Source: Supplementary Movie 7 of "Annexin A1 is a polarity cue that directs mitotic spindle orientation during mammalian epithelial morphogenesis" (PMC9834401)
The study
The authors study Annexin A1 (ANXA1), a membrane-associated protein, in dividing mammary epithelial cells. They reduce it with siRNA and film live cells to test whether it has a role in cell division.

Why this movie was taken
It is one of several live recordings of MCF-10A cells, a non-transformed human mammary epithelial line, made to compare control and ANXA1-siRNA cells. Here the cells were transfected with si-ANXA1#1 for 72 h; a separate movie shows si-Control cells. Microtubules are labelled with SiR-tubulin (green) and DNA with Hoechst 33342 (magenta). Single panel, both colours merged. Each frame is a maximum intensity projection of 40 planes spaced 0.6 µm apart, taken on a DeltaVision widefield-type microscope and deconvolved. One frame every 2.5 min, 56 frames; the printed clock runs from 0.0 to 137.5 min. Scale bar 5 µm.

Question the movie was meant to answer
In a cell treated with ANXA1 siRNA, what do the microtubules and the DNA do over time, and does the cell go through division?

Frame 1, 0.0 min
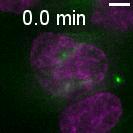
These are MCF-10A mammary epithelial cells, and the question is whether a cell with reduced ANXA1 can build a spindle, align its chromosomes and divide. Normally, as such a cell enters mitosis, its duplicated centrosomes move apart and nucleate more microtubules while the chromatin condenses. Once the nuclear envelope breaks down, microtubules capture kinetochores, and motors and cortical forces bring the chromosomes to a metaphase plate and position the spindle. Anaphase waits until the checkpoint is satisfied. In mammary epithelium ANXA1 is reported to polarise LGN, the cortical anchor for NuMA and dynein (PMC10729819), so its loss could plausibly act through the cortex that pulls astral microtubules, but this frame cannot test that.

No cell has assembled a spindle yet. Hoechst fills broad, rounded nuclei with mottled chromatin and fairly smooth borders, so the envelopes are probably intact. The central DNA is either one lobed nucleus or two nuclei overlapping in the projection. SiR-tubulin picks out two faint foci about 7.5 µm apart, one over the central DNA and one at its edge, each drawn into a streak of microtubules; they are probably this cell's two separated centrosomes. A third, much brighter spot lies outside the nucleus, about 14 µm from the first, and may be a midbody remnant or a neighbour's structure. Late interphase or prophase fits best; condensation and growing asters would confirm mitotic entry.

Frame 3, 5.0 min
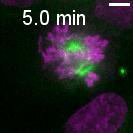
The central cell has entered prometaphase: its nuclear envelope has very probably broken down between 2.5 and 5 min, giving spindle microtubules access to the chromosomes. At 2.5 min the chromatin was already coarser and clumped near the nuclear border, but still held a nuclear outline. By 5 min Hoechst shows compact chromosome arms and clusters with no common boundary.

SiR-tubulin has risen sharply at two asters about 6 µm apart, consistent with the burst of centrosomal nucleation that follows Cdk1, Aurora A and PLK1 activation. They probably grew from the two faint foci at the nucleus, about 7.5 µm apart at the start, so the poles have not moved farther apart as the envelope broke. The chromosomes lie scattered around both asters, and a small group sits on the outer side of one, as expected before congression. The shared chromosome array favours one lobed nucleus, and the bright outlying spot stays apart and grows no aster. ANXA1 siRNA has therefore not prevented mitotic entry or formation of two poles here.

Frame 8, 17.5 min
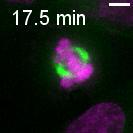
The cell is building an unusually short bipolar spindle and congressing its chromosomes, but it is still in late prometaphase. By 10 min Hoechst shows the scattered arms gathered into clusters around the spindle, an arrangement typical of early prometaphase, and from 12.5 min more chromatin lies between the poles. It now forms a thick, uneven band, probably through kinetochore capture and motor-driven congression.

Alignment is incomplete. One chromosome group, outside the same pole since 5 min, still lies beside or slightly behind it. Such chromosomes often need CENP-E to slide toward the plate and would keep the spindle checkpoint active.

The tubulin-rich ends stay about 6–6.5 µm apart, whereas in the study's si-Control cell the poles are 12–14 µm apart within a few minutes of breakdown and flank a plate by about 10 min. Tilt out of plane could shorten the projected length. The spindle has also turned steadily, about 75° in projection, much more than the rocking of the control spindle. Dynein–NuMA pulling on astral microtubules from the cortex could cause this, and uneven pulling without ANXA1 is a plausible reason for its extent.

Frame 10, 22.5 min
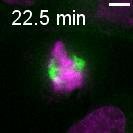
The cell is still in prometaphase, about 17.5 to 20 min after envelope breakdown, and it is gathering its chromosomes unevenly. One half of the band has tightened into a narrow arm between the poles, as expected when sister kinetochores attach to opposite poles. The other half remains a broad mass, and the chromosomes lagging beside one pole have drawn closer to it but still reach back past that pole. SiR-tubulin overlaps the DNA there, so these chromosomes probably contact microtubules without stable bipolar attachment, and their kinetochores would be expected to keep the checkpoint on. A twisted or tilted plate could also look broad at one end in projection.

The spindle keeps turning, by roughly another 20°, with its poles 6–7 µm apart and no sustained elongation, so anaphase has not begun. Cortical pulling on astral microtubules remains a plausible cause. The si-Control cell already held a full plate about 10 min after breakdown, so congression here is slow by comparison, although one cell of each kind does not establish an ANXA1 defect.

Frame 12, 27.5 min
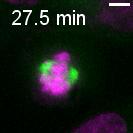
The cell is still in prometaphase, 22.5 to 25 min after envelope breakdown, and its spindle is turning as a unit with the chromosomes attached. The pole axis swings by about another 30° in projection, and the chromosome band turns a similar amount in the same direction. This means the whole apparatus is rotating, rather than one pole slipping past the DNA. Torque from cortical dynein acting on astral microtubules is still the likely driver; continued turning suggests that it has not found a stable orientation, but astral fibres are not resolved.

Congression advances on one side only. The Hoechst array shortens from about 12 to 10 µm, and the broad mass withdraws from beside one pole. At the other pole a chromosome group still sits alongside, as far out as the pole itself, so those kinetochores probably lack bipolar attachment. The poles stay about 6.5–7 µm apart and no sister sets separate, consistent with an unsatisfied checkpoint. An ANXA1 role in this lag remains possible, not shown.

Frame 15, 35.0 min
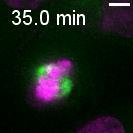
The cell remains in prometaphase, 30 to 32.5 min after envelope breakdown, with a bipolar spindle that still lacks a flat metaphase plate. The chromosome group that sat alongside one pole has joined the larger mass, which now lies mostly on the equatorial side of that pole. CENP-E-driven sliding or new bipolar attachments could explain this.

The mass stays broad, however, and the whole array remains 10–11 µm long. Its narrower half now reaches toward the same pole, where Hoechst and SiR-tubulin overlap from 30 min onward. Some of those chromosomes may still be attached mainly to that pole, although overlap in projection cannot prove contact.

The spindle and chromosomes turn together by another 15–20°, and the turning stops after 32.5 min. The poles stay roughly 6–7 µm apart without lasting elongation, and no sister sets separate, as expected with an active checkpoint. Mitosis is now late by comparison: the si-Control cell, carrying the same two dyes, entered anaphase about 30 min after breakdown. That fits a delay from ANXA1 loss, although a single control cell cannot exclude sensitivity of this cell to Hoechst illumination or SiR-tubulin.

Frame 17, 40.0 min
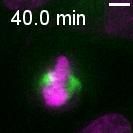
The cell's narrower chromosome half has tightened into a plate-like arm. The arm lies roughly midway between the poles and nearly perpendicular to their axis, so most of its sister kinetochores are probably attached to opposite poles. Alignment is still one-sided: the other half stays a rounded mass filling most of the interpolar width. Hoechst and SiR-tubulin also still overlap beside one pole, where a few chromosomes or dense kinetochore fibres may lie. A plate tilted or twisted in depth could give the same uneven outline in projection.

The spindle has now reversed. After turning one way by about 140° since 5 min and pausing at 32.5 to 35 min, its axis swings back by about 25°, mostly between 37.5 and 40 min, and the chromosomes turn back with it. A reversal fits shifting or competing cortical pulls on astral microtubules better than one steady torque, though astral fibres are not resolved.

The poles stay about 6 µm apart and no sister sets part, 35 to 37.5 min after envelope breakdown. An active checkpoint remains the simplest explanation; it is past the time at which the si-Control cell entered anaphase.

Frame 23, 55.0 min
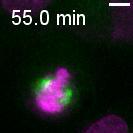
The cell remains arrested in prometaphase or a poor metaphase, 50 to 52.5 min after envelope breakdown. Its narrower chromosome half has not grown into a full plate: by 55 min it is a short arm ending in a knob, while the other half stays a broad mass that changes shape. A small group juts out beside one pole at 47.5 min, is gone by 50 min, and the mass then widens at 52.5 min. Such shifts would fit repeated loss and remaking of kinetochore attachments, although turning in depth could also alter the outline.

The spindle now rocks instead of turning one way. The pole axis swings back and forth over about 25–30°, and the spindle shifts about 2 µm toward the broad mass, more than the neighbouring nuclei move. Unbalanced cortical pulling is a plausible cause, but cell movement could contribute.

The poles stay about 6–7 µm apart and no sister sets separate, so checkpoint signalling probably persists. The delay is now substantial: at a similar time after breakdown the si-Control cell had already separated its chromosomes and formed a midzone bundle between the daughter sets. This supports an ANXA1 effect without proving it from one cell of each kind.

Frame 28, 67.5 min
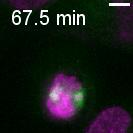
The cell is still in mitosis 62.5 to 65 min after envelope breakdown, and its plate-like chromosome arm is no longer visible as a narrow band. The short arm keeps its knob until 60 min, then broadens from about 3 to 6 µm between 62.5 and 67.5 min. Hoechst there is also dimmer than in the compact opposite mass, and no gap separates two sister sets.

A plate that was edge-on may be tipping toward face-on. The SiR-tubulin at one pole increasingly overlaps DNA, and the poles, 6–7 µm apart before, now project 5–5.7 µm apart, both as tilting would produce. Alternatively, aligned chromosomes may be scattering as attachments fail. Spindle pulling can also separate sister chromatids after long arrest (cohesion fatigue), but this is described in cells held with aligned, bioriented chromosomes (PMC3149067), which this cell has not visibly achieved. The projection cannot distinguish these.

The pole axis turns a net 25° or so, and the spindle moves 2–3 µm, mostly after 60 min. Unstable cortical anchorage would fit, but movement of the whole cell is also possible. There is no anaphase elongation, and checkpoint arrest remains likely.

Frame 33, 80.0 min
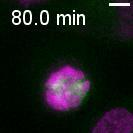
The cell's chromosome array opens from a lopsided band into rounded clusters around both poles, and at 75 to 77.5 min after envelope breakdown it still has not entered anaphase. The change is abrupt, between 70 and 72.5 min: the compact mass opens into clusters around both SiR-tubulin-rich poles, and a small group appears outside one pole and stays there through 80 min. By then, Hoechst spans about 10 µm in both directions.

Tilt and scattering both remain possible. The poles now project about 4–5.5 µm apart, as a spindle 6–6.5 µm long would if tipped by roughly 30–50°. Such a tilt alone would spread a thick array 10–11 µm across to about this width and could carry its rim past the poles. Scattering through failing attachments would look much the same. Single chromatids are not resolved, so cohesion fatigue cannot be tested, and the lack of any earlier full plate makes it less likely.

At 77.5 min SiR-tubulin fills a cleft in the chromatin, but the masses lie on either side of the pole axis, not at opposite poles, and the cleft is largely closed by 80 min. This is not segregation. Checkpoint arrest remains probable.

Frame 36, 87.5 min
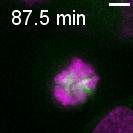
The cell is still held in mitosis 82.5 to 85 min after envelope breakdown, with its chromosomes surrounding a short spindle rather than forming a plate across it. Hoechst still covers about 10–11 µm in both directions, mainly in two large masses flanking the pole axis. The chromosome group outside one pole persists throughout and broadens by 87.5 min, so those chromosomes have probably not congressed, unless they are the rim of a tilted array.

At that pole, SiR-tubulin sharpens by 85 min into bright bundles that separate this group from the main mass, and by 87.5 min one short bundle projects outward between chromosomes. These may be kinetochore or astral fibres; an extra pole is possible but unproven. The two main tubulin concentrations draw from about 5 to 4 µm apart, through tilt or real spindle shortening. Either opposes anaphase B, and no sister sets separate.

Spindle and chromosomes drift together by 2–2.5 µm, more than the neighbouring nucleus, consistent with unsettled cortical anchorage or movement of the whole cell.

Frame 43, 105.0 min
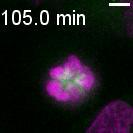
The cell is still held in mitosis about 100 min after envelope breakdown, and its chromosomes have settled into a lobed ring around a short central spindle. From 100 min, deeper clefts divide the Hoechst signal into distinct clusters. SiR-tubulin stays mostly inside the ring, with bundles reaching between clusters. These chromosomes are probably still microtubule-attached, with arms pushed outward by polar ejection forces.

The main tubulin concentrations lie only about 3 µm apart by 105 min, down from 4–5 µm at 90 min, while the DNA still spans about 11 µm. A ring around close poles fits either a bipolar spindle viewed closer to end-on or a partly collapsed spindle. In other human cells, chromosomes not yet attached end-on also form a ring around the young spindle and at its equator (PMC5832872), so the ring does not by itself mean that a finished plate fell apart. The outward bundle beside one pole recurs until 100 min, then fades, so a stable extra pole is less likely.

No sister sets separate and no nucleus re-forms, consistent with continued checkpoint arrest. The chromosomes' small net drift is similar to that of the neighbouring nucleus, so it is no evidence of cortical pulling.

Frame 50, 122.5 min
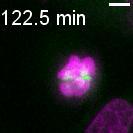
The cell is still held in mitosis 117.5 to 120 min after envelope breakdown, and its open chromosome ring has drawn in without forming a plate. Hoechst shrinks from about 11–12 to 9 µm along the pole axis, gradually at first, then with brighter, tighter packing between 120 and 122.5 min, when chromatin also fills much of the centre. Over the same time the main SiR-tubulin concentrations go from about 3 to 4 µm apart. A ring that narrows along the pole axis while its poles part slightly fits a spindle turning back toward side-on; chromosomes may also be pulled inward by shortening kinetochore fibres or be condensing further during long arrest.

Two masses still flank the pole axis with a cleft between them. They do not move apart, and the poles remain closer than the 6–7 µm of the first hour, so this is not anaphase. Checkpoint arrest remains likely.

A compact tubulin focus near one pole recurs from 107.5 min and sharpens by 120 to 122.5 min at the chromatin edge. It is probably that pole coming into profile, though a fragment of it or an extra pole cannot be excluded.

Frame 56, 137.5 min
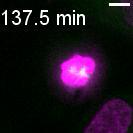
The cell ends the movie undivided, 132.5 to 135 min after envelope breakdown, as its chromosomes pack into one dense mass around a collapsing spindle. Hoechst contracts from about 9 to just under 8 µm across the pole axis, mostly by 127.5 min, and brightens as the clefts close, while the neighbouring nucleus keeps its brightness. Both main SiR-tubulin concentrations persist inside the mass but draw from about 4 to 2.5 µm apart, and the total spindle signal falls by roughly 40% after 125 min. Loss of microtubules with real collapse now fits better than turning end-on, which should open the chromosome ring again.

Exit without division (slippage) should decondense the chromatin and re-form a nucleus, the opposite of this. Hypercondensation in a prolonged arrest fits better, possibly the start of mitotic death, with greater dye entry adding to the brightness and to the Hoechst haze spreading around the chromatin; no fragmentation is visible. The outer tubulin focus dwindles to a short tail on one pole, so it was probably part of that pole, not an extra one.

This ANXA1-siRNA cell thus built a short bipolar spindle but never showed a full plate, anaphase or cytokinesis. The si-Control cell divided within the hour. One cell of each kind, however, cannot make ANXA1 loss the proven cause.

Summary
To divide, a cell must attach sister kinetochores to opposite spindle poles, align its chromosomes and satisfy the spindle checkpoint before anaphase; cortical LGN–NuMA–dynein pulling on astral microtubules orients the spindle. This ANXA1-siRNA cell entered mitosis normally enough. It had an intact nucleus with two faint centrosomal foci at 0 min, and its envelope very probably broke down between 2.5 and 5 min, as two microtubule asters grew. It built a bipolar spindle by about 17.5 min, but a small one, about 6–7 µm between poles against 11–14 µm in the si-Control cell. Only part of its chromosomes formed a plate-like arm between the poles (22.5–55 min), while the rest stayed a broad mass. The spindle and chromosomes turned together by about 140° up to 32.5 min, then reversed and rocked. From 62.5 min the arm broadened, and by 72.5 min chromosomes surrounded both poles, through tilt, scattering or both. The chromosomes formed a lobed ring around poles about 3 µm apart by 105 min, then compacted into one dense mass by 137.5 min as spindle signal fell. The arrest probably reflects persistent checkpoint signalling, which was not measured.

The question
The movie answers the descriptive question clearly for this cell: its microtubules form a small bipolar spindle, its DNA condenses but never aligns fully, and the cell does not divide during the recording. Frames at 22.5 and 55 min show two poles with one-sided alignment; 87.5 min shows chromosomes around a short spindle; 137.5 min shows one compact DNA mass still containing tubulin foci, with no separated sister sets or daughter nuclei. Its later fate is unknown. Whether ANXA1 loss is responsible is answered only in part. The si-Control cell, filmed with the same dyes, had a plate about 10 min after envelope breakdown and entered anaphase at about 30 min, so the dyes alone do not force an arrest. But the outcome varies between knockdown cells: of two other ANXA1-siRNA cells, one divides with chromatin bridges and one separates its chromosomes on a multipolar spindle. The evidence is consistent with ANXA1 supporting spindle size, alignment and positioning; single cells, without rescue, cannot establish cause.

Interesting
1. The spindle is about half the control length from the first hour, and its chromosome array later opens into a ring while the projected poles draw closer. Part of the smallness and most of the apparent plate loss could be tilt in depth; failing kinetochore attachments would look similar, and cohesion fatigue is less likely because no full plate came first. Confidence is high for a short projected spindle, low for scattering. Tracking kinetochores and centrosomes in 3D would separate these.

2. The spindle turns with its chromosomes for about 30 min, then reverses, rocks and shifts toward the broad mass. Uneven cortical pulling could explain this: ANXA1 and its partner S100A11 are reported to polarise LGN at the lateral cortex (PMC10729819), and the study's own knockdown movies are described as showing one-sided, central or circumferential LGN. The movement is clear in projection; its cause is uncertain. Imaging the cell membrane, NuMA and dynein in control, siRNA and ANXA1-rescued cells would separate spindle movement from whole-cell movement.

3. Late in the arrest Hoechst compacts and brightens, a Hoechst haze spreads around the mass, and spindle signal falls by about 40% within 12.5 min as the poles draw together. This might be hypercondensation preceding mitotic death, or dye entry and phototoxicity. Confidence is low. Longer, lower-light filming with H2B-mCherry and a caspase reporter would distinguish them.

